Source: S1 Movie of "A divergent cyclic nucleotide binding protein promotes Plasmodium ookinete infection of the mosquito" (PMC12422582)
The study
The authors work on the rodent malaria parasite Plasmodium berghei and its ookinete, the crescent-shaped stage that forms in the mosquito gut after a blood meal. They delete or truncate a putative cyclic nucleotide-binding protein found at the ookinete apex and test what this does to the parasite.

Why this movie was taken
It is the wild-type reference for an in vitro motility assay; a companion movie shows the deletion mutant. Cultured ookinetes were purified on a magnetic column, mixed 1:1 with Matrigel, sealed under a coverslip, kept at 21°C for 30 min and imaged with a 40X objective, one image every 20 s for 15 min (45 frames). Single panel. The parasites appear bright on black; the fluorophore is not stated for this movie. The coloured lines are tracks added with the ImageJ plugin MTrackJ, one colour per tracked object; whole tracks are already drawn in the first frame, so they are not a signal from the cells. Coloured tints or outlines on objects seem to belong to the same overlay (not stated). No clock is printed. Scale bar 20 µm.

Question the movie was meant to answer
What do wild-type ookinetes do in Matrigel over 15 min, and does their position or shape change, how and how fast?

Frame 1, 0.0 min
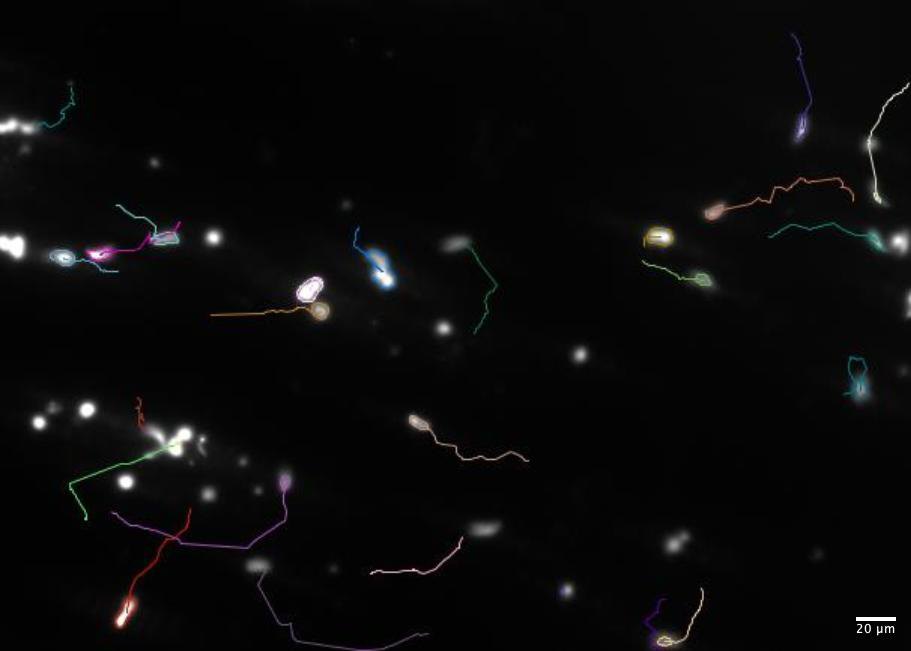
Ookinetes are the motile zygotes of *Plasmodium*, and in the mosquito they must glide out of the blood meal and cross the midgut epithelium to become oocysts. From other work, micronemes at the apical end release adhesins such as CTRP. Actin and myosin A, anchored in the inner membrane complex beneath the plasma membrane, drive these adhesins rearward, pushing the cell forward without cilia or amoeboid protrusions. cGMP signalling through PKG, with calcium, keeps this machinery active, so an apical protein with putative cyclic nucleotide-binding domains is a plausible regulator. Matrigel gives the wild-type parasites a three-dimensional matrix to grip, and this movie sets the normal speed and path against which the mutant is judged.

At this moment the parasites are mostly dispersed single cells, with one cluster at the lower left. Many are elongated, roughly 10–15 µm long, as expected of ookinetes; others are compact and round, probably unconverted female gametes or zygotes, or ookinetes seen end-on. Blurred cells lie at other depths in the gel. One frame cannot show movement, but the pre-drawn tracks, many about 40–110 µm long, predict gliding over several body lengths at roughly 3–7 µm/min, along bending paths.

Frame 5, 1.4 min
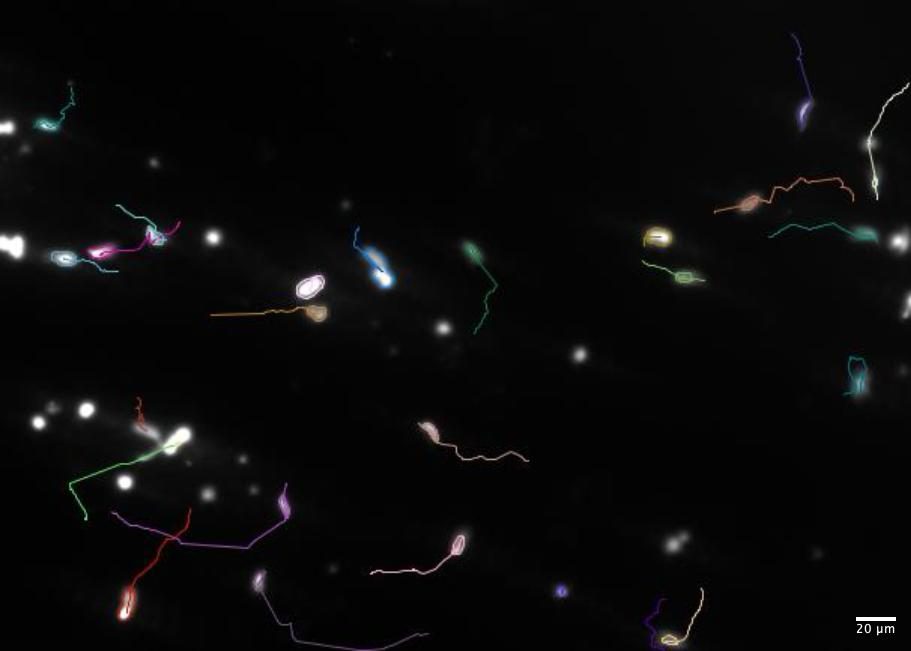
The wild-type ookinetes are already gliding, and they do so individually. Over 1.4 min the motile cells advance roughly 5–19 µm, about 4–13 µm/min. The fastest, at upper right, covers more than a body length, mostly after the first 20 s. This exceeds the 3–7 µm/min I predicted from track length, so those averages probably hide bursts and slow phases. Neighbours move in different directions while round cells stay put, which rules out drift of the gel and points to each parasite's own actin–myosin motor.

Gliding comes with turning and bending. Two blurred ookinetes in the lower half swing from lying crosswise to pointing along their tracks and come into focus, so they are probably tilting or changing depth in the matrix. Others change from ovals to slender, curved profiles. The curvature probably reflects the crescent, held by subpellicular microtubules and seen from a new side, rather than a remodelled cell. Several elongated cells barely move, perhaps from poor grip or low motor activity.

Beside the lower-left cluster, a thin, curved body about 11 µm long, slimmer than the ookinetes, bunches up by 0.3 min and is lost against the bright cells by 1.0 min. It probably slid over or under them; its identity is unclear.

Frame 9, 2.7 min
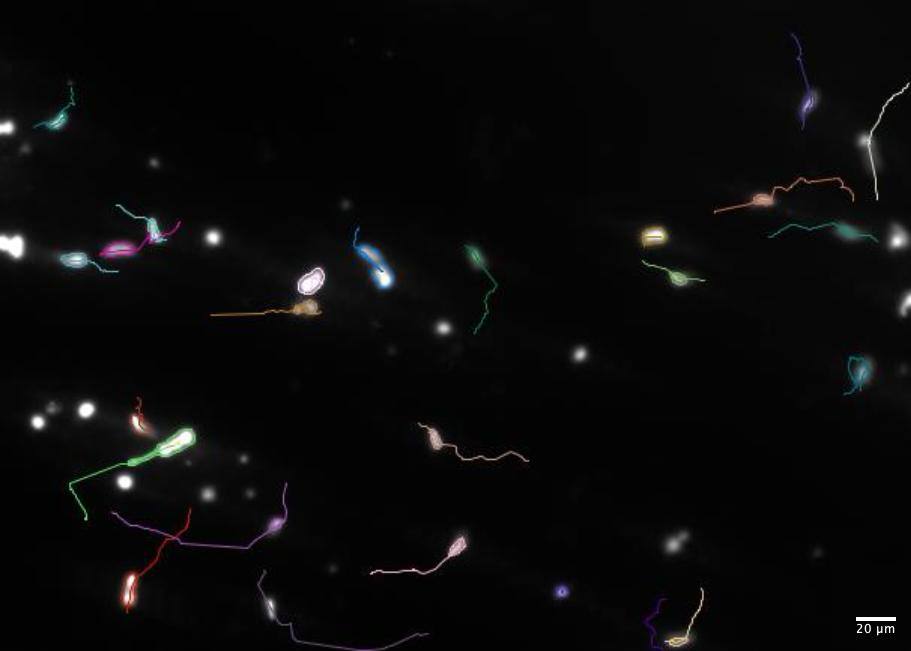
The wild-type ookinetes keep gliding, but individual cells can stop and go. Of the two parasites that had swung into line with their tracks in the lower half, one covers about 14 µm, near 11 µm/min, while the other, which had just travelled some 16 µm, advances less than 1 µm. It stays slender and in view, so a pause in drive or grip is likelier than loss from the focal plane. Several others move about 5–12 µm (4–9 µm/min), while some elongated cells and the round ones hardly shift.

Another glider in the lower half turns where its path bends, its profile shortening and blurring, which fits tilting in depth better than contraction. Beside the lower-left cluster, an ookinete sharpens, steepens and backs away from its neighbours, while a tapered cell at the cluster's edge barely advances.

Left of centre, a compact cell that was almost still at first shows a lobe by about 2.0 min and shifts about 6 µm along its track. The bright part keeps its round outline, so it could be an ookinete emerging from a curled pose or a round cell with a smaller body beside it.

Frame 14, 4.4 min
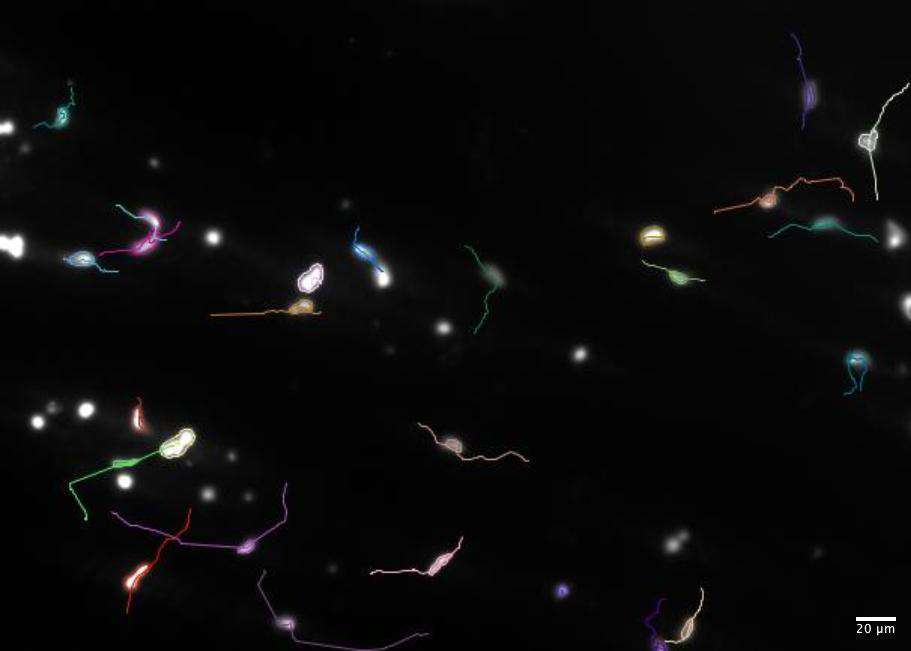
The ookinetes keep gliding, and some now pull free of neighbours, so motor force can overcome contact with other cells as well as move a parasite through the gel. At the lower-left cluster, the tapered cell that had barely advanced lengthens its link to the group, then separates between 3.4 and 3.8 min and leaves the two compact cells behind. Near the centre, an ookinete gradually parts from a bright round cell that stays put; what looked like one long body was two cells. Neither stationary partner is dragged along, so these contacts are probably weak.

A glider in the lower half keeps about 11 µm/min, covering nearly 19 µm and following the bend in its path. The cell that had paused restarts and covers about 11 µm, so its stop was not an arrest, while the first leader at upper right drops to about 2 µm/min. Others advance 10–13 µm (6–8 µm/min). The compact cell with a lobe moves only about 3 µm and its bright part is still round, so whether it is an ookinete stays open. At left, one parasite glides into a neighbour; their overlapping profiles form an arc, probably not one bent cell.

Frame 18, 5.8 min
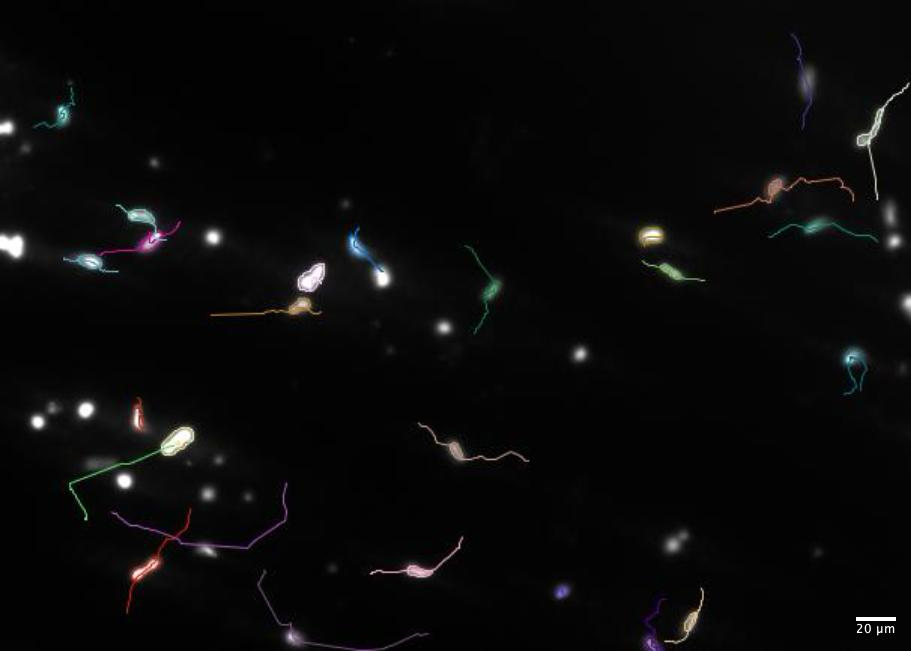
The fastest ookinete shows how body shape can steer gliding. In the lower half it covers about 20 µm at a steady 14–15 µm/min, along a shallow arc that bows away from its straight drawn track. Its long axis swings with the arc, and its curved profile bends the same way, so a rigid crescent driven along its own curve probably explains the turn. Rolling about its axis may add to it: in other Matrigel assays ookinetes follow left-handed helical paths [PMC4286792]. The straight track there is probably interpolated, so track length can understate distance travelled.

The tapered cell that left the cluster glides another 13 µm or so and blurs, probably changing depth. The overlapping pair at left has parted, confirming two cells. At the right edge, an elongated cell emerges from beside a round one that stays put, another contact that does not hold a glider.

Most others advance about 2–6 µm/min, while the round cells remain still. At upper right, a glider that had come to overlap a stationary round cell slides out on its far side between 5.1 and 5.8 min. The compact profile there was two superimposed cells, not one cell lengthening, so gliders pass round cells without carrying them along.

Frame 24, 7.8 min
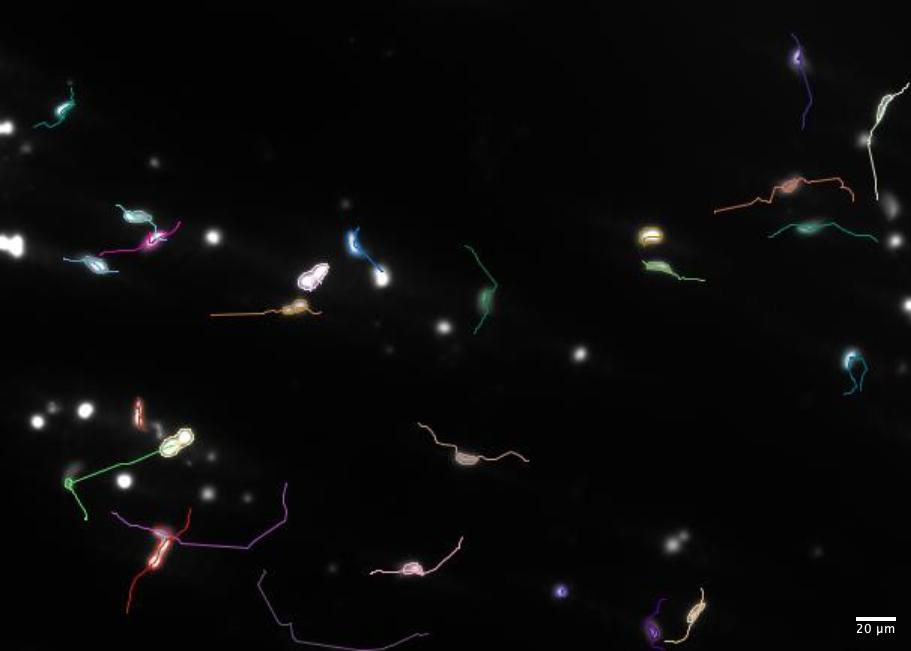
The ookinetes keep gliding, and turning into new headings accounts for much of their path shape. The cell that left the cluster at lower left covers about 13–15 µm and swings from nearly horizontal to steep as it reaches its track's bend. Body axis and heading change together, as expected if the apical end leads and the curved pellicle follows.

A slender, dim body pokes out of the cluster from about 6.8 min and separates between 7.5 and 7.8 min, already arched, while the two round cells stay put. It resembles the thin, curved body that vanished against this cluster in the first minute, so it has probably crossed over or under the brighter pair, or been held there. It is slimmer than the other gliders, so it may not be a typical ookinete.

The fast cell in the lower half slows to about 11 µm/min and blurs, then overlaps a neighbour advancing at about 5 µm/min. They may be crossing at different depths, so contact is uncertain. Another glider leaves through the lower edge. At upper right, a blurred cell sharpens while moving about 14 µm, consistent with travel in depth too.

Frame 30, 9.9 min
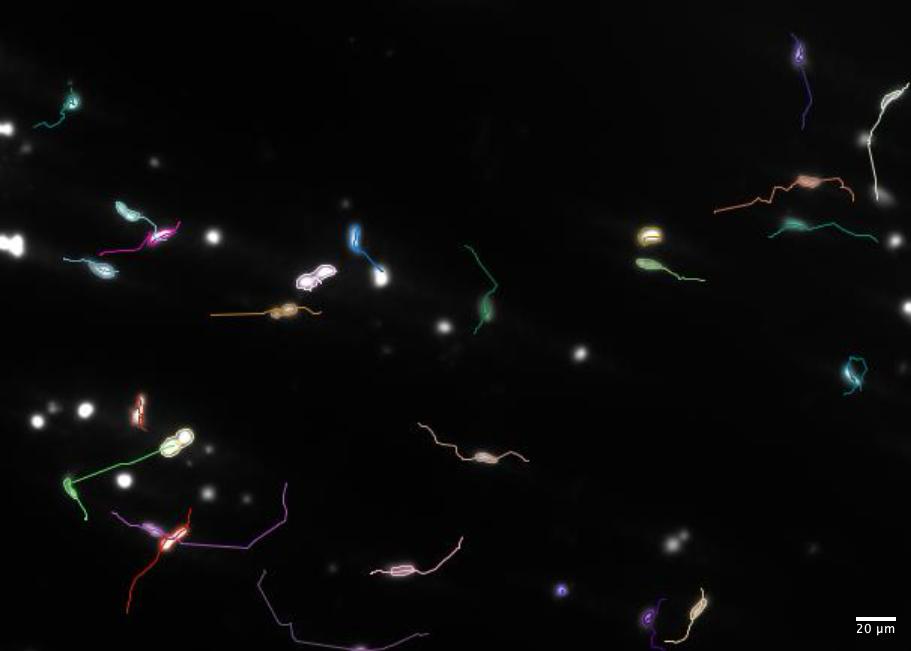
The ookinetes keep gliding, and their changes of pace are individual rather than shared: most tracked cells cover about 3–11 µm, or 2–5 µm/min. The former fast cell in the lower half falls to about 3 µm/min, and two at upper right drop from about 7 to 1–3 µm/min. More than half of the tracked cells instead go faster than in the previous interval, including one at the right that leaves a near standstill for about 4 µm/min. Intermittent motor activity or adhesion fits this; travel in depth may contribute.

The former fast cell and its neighbour overlap, then draw apart on their own headings, so one probably passed over the other or met only weak contact. The slender, dim body that left the cluster arches, reaches an almost stationary elongated ookinete by about 8.5 min and lines up alongside it. A flexing body or a rotating curved one could produce the arch.

At its sharp bend, the former cluster cell lengthens along its new heading while barely advancing, so here reorientation precedes travel. Near the centre, a two-lobed profile lengthens, probably one cell sliding off another. The glider that left through the lower edge seems to be returning, so its disappearance was not an arrest.

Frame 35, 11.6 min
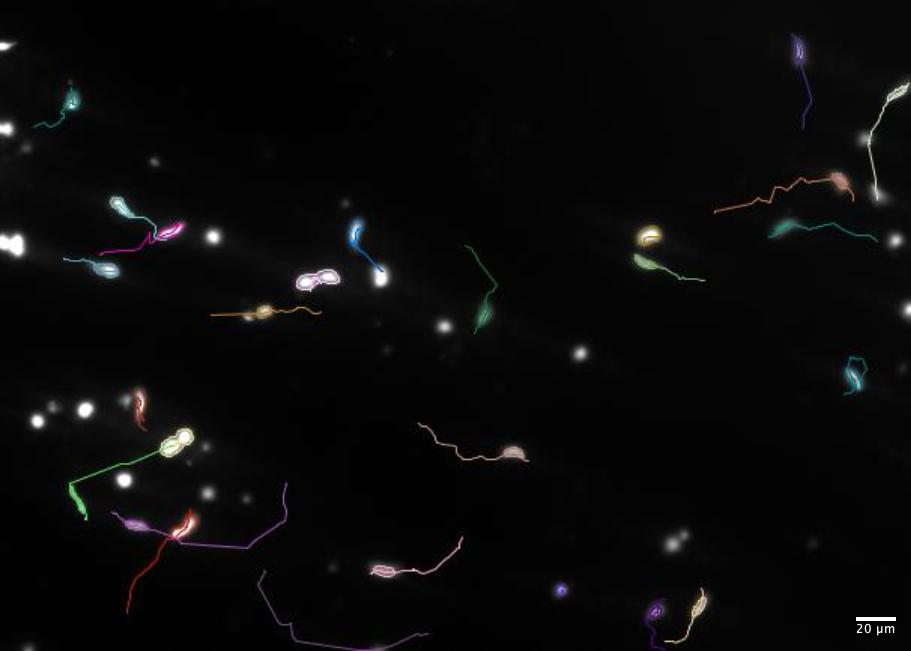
Some ookinetes now burst while others idle: two cover roughly 15–16 µm, near 9 µm/min, one at upper right and one on the winding path in the lower centre. Several others make about 4–6 µm/min, including the former fast cell, while some elongated cells barely advance. Neighbours in the same gel thus change pace independently, which points to motor activity or grip set cell by cell. Both leading cells blur and shorten, so they are probably tilting or changing depth.

The former cluster cell has completed its turn and glides along the new heading, about 7–8 µm, so reorientation did lead into travel. At the nearly stationary elongated ookinete, a dim body peels away sideways from 10.2 min; it is probably the slender body that had lined up there, and its partner stays put.

Left of centre, the compact cell and its smaller, dim lobe travel some 12 µm together, the lobe in front. From about 10.2 min a gap separates them and the larger part is still round, so they are probably two bodies rather than one curved ookinete. The front one could be towing the round cell or being pushed by it; either way, this contact does not break.

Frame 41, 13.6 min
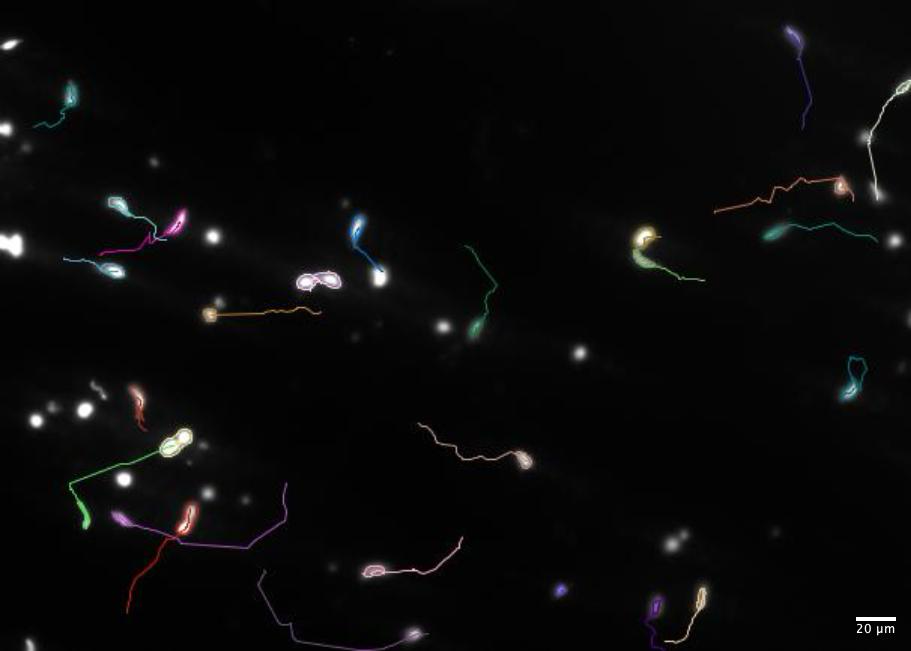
Gliding continues as bursts and slow phases within single cells. The glider that crossed the lower edge has returned and covers about 18–20 µm (9–10 µm/min), while the two previous leaders slow to about 2–3.5 µm/min and the former cluster cell keeps its pace of 4–5 µm/min.

The round cell left of centre barely moves until 13.3 min, then jumps about 28 µm by the next frame, roughly 80 µm/min. That is far too fast for this motor as seen elsewhere here. Most stationary round cells twitch the same way in that step, by no more than about 0.5 µm, so a small flow or gel disturbance that tore this pair loose is more likely. Its dim companion lands beside it on a different side, supporting a separate attached body.

The dim body that peeled away at lower left comes into focus from 13.0 min as a thin, sinuous profile about 12 µm long. A planar crescent cannot project as an S, so this body flexes or is helical. Ookinetes are reported to have a left-handed corkscrew shape [PMC4286792], but this body is slimmer than its neighbours and may not be a typical one.

Centre-right, two ookinetes now touch, forming an arc.

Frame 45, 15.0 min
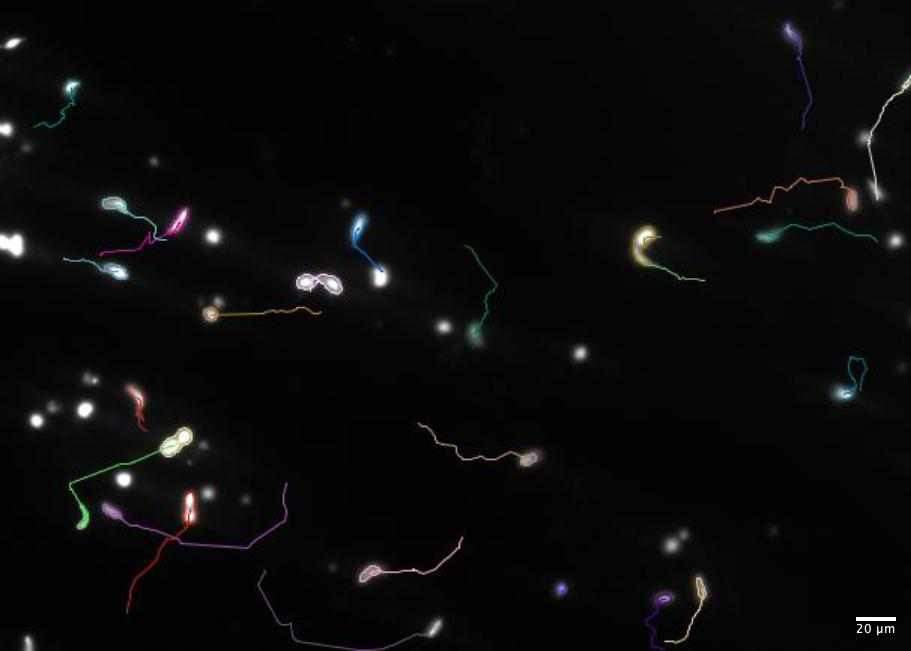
The wild-type ookinetes remain motile to the last frame, still mixing travel with turning. The cell that had returned from the lower edge advances about 11 µm, mostly after 14.3 min, as its blurred oval becomes slender and sharp, so it is probably levelling into the focal plane. At upper right, one of the slowed leaders moves again, covering about 8–9 µm as it turns sharply and lengthens along its new heading, so a slow phase is not an arrest. Others make about 3–6 µm/min, and several barely move.

The gliders as a group have nevertheless slowed. Their median pace was about 5 µm/min over the first five minutes and is about 3 µm/min over the last five, and every tracked glider is slower. Declining motor activity, light exposure or drift to other depths could each contribute.

The round cell that jumped left of centre has not moved since, nor has its dim companion, which favours passive displacement over a motor burst.

The thin, sinuous body goes from an S to a hook within about 20 s, then to two dim spots. A rolling helix or active flexing could do this; its identity remains uncertain.

Centre-right, the two touching ookinetes slide closer into one continuous arc, so this contact persists.

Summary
Wild-type ookinetes glide through Matrigel as independently motile cells. From other work, apically secreted adhesins are driven rearward by actin–myosin A, under cGMP–PKG and calcium control [PMC3942320 for PKG]; none of these molecules is visible here. From the first minutes, elongated parasites advance in different directions while round cells stay put, so gel drift cannot explain the movement. By 4.4–5.8 min several pull away from, or slide past, stationary neighbours. At 4.4–5.8 min the fastest follows a shallow arc at 14–15 µm/min, its curved body swinging with the path. The cell that left the lower-left cluster turns at about 7.8–9.9 min with little advance, then moves off on its new heading by 11.6 min. Single cells pause and burst at different times throughout. Beneath this, the group slows: the median pace falls from about 5 µm/min in the first five minutes to about 3 µm/min afterwards, though gliders are still moving at 15.0 min. Apparent lengthening and shortening accompanies turning, focus change or overlap with other cells, so it probably reflects reorientation or superposition more than growth or contraction.

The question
Wild-type ookinetes change position clearly. Comparing 0.0 with 15.0 min, the farthest gliders end about 60–95 µm from their start, averaging roughly 4–6 µm/min with bursts of 10–15, while others move only 20–30 µm or hardly at all. This is near the 10.5 µm/min along-path speed and 66 µm net displacement in 10 min reported for wild type in Matrigel [PMC4286792], though somewhat slower. The 28 µm jump of a round cell at 13.3–13.6 min is excluded: stationary cells twitch in the same step, so it is probably passive.

Shape is answered only partly: profiles change within 20 s to minutes, but one focal plane cannot separate bending from tilting or rolling. In other work ookinetes are corkscrew-shaped and follow left-handed helices, about 1.6 min per turn [PMC4286792]; rotation of such a body would give profile changes like these, but handedness cannot be read here. Speeds are likewise projected minima for cells moving in depth. The movie alone does not test the deleted protein's role.

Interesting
First, speed fluctuates within single cells on top of the group's decline: one ookinete covers 16 µm, stops for over a minute, then restarts, and leaders at 11.6 min slow by 13.6 min. Motor signalling or adhesion may switch on and off, and helical or depth travel may contribute. I am confident of both patterns, not their causes. Fast three-dimensional imaging with a calcium reporter, at different light doses and gel densities, would test this.

Second, turning can be separated from advance. The former cluster cell turns before travelling, and one ookinete at the right loops back to within about 9 µm of its start by 15.0 min, so net displacement would miss its motility. Body curvature may set the path, or the apex may steer. I am moderately sure; an apical marker with three-dimensional tracking of curvature would help.

Third, a thin, curved body vanishes against the lower-left cluster in the first minute. Probably the same body emerges at about 7 min, moves past a neighbour and changes from S to hook within about 20 s near the end. It could be a flexible or helical cell, perhaps not an ookinete. Confidence is low; stage-specific surface staining, such as P28, and faster imaging would identify it.

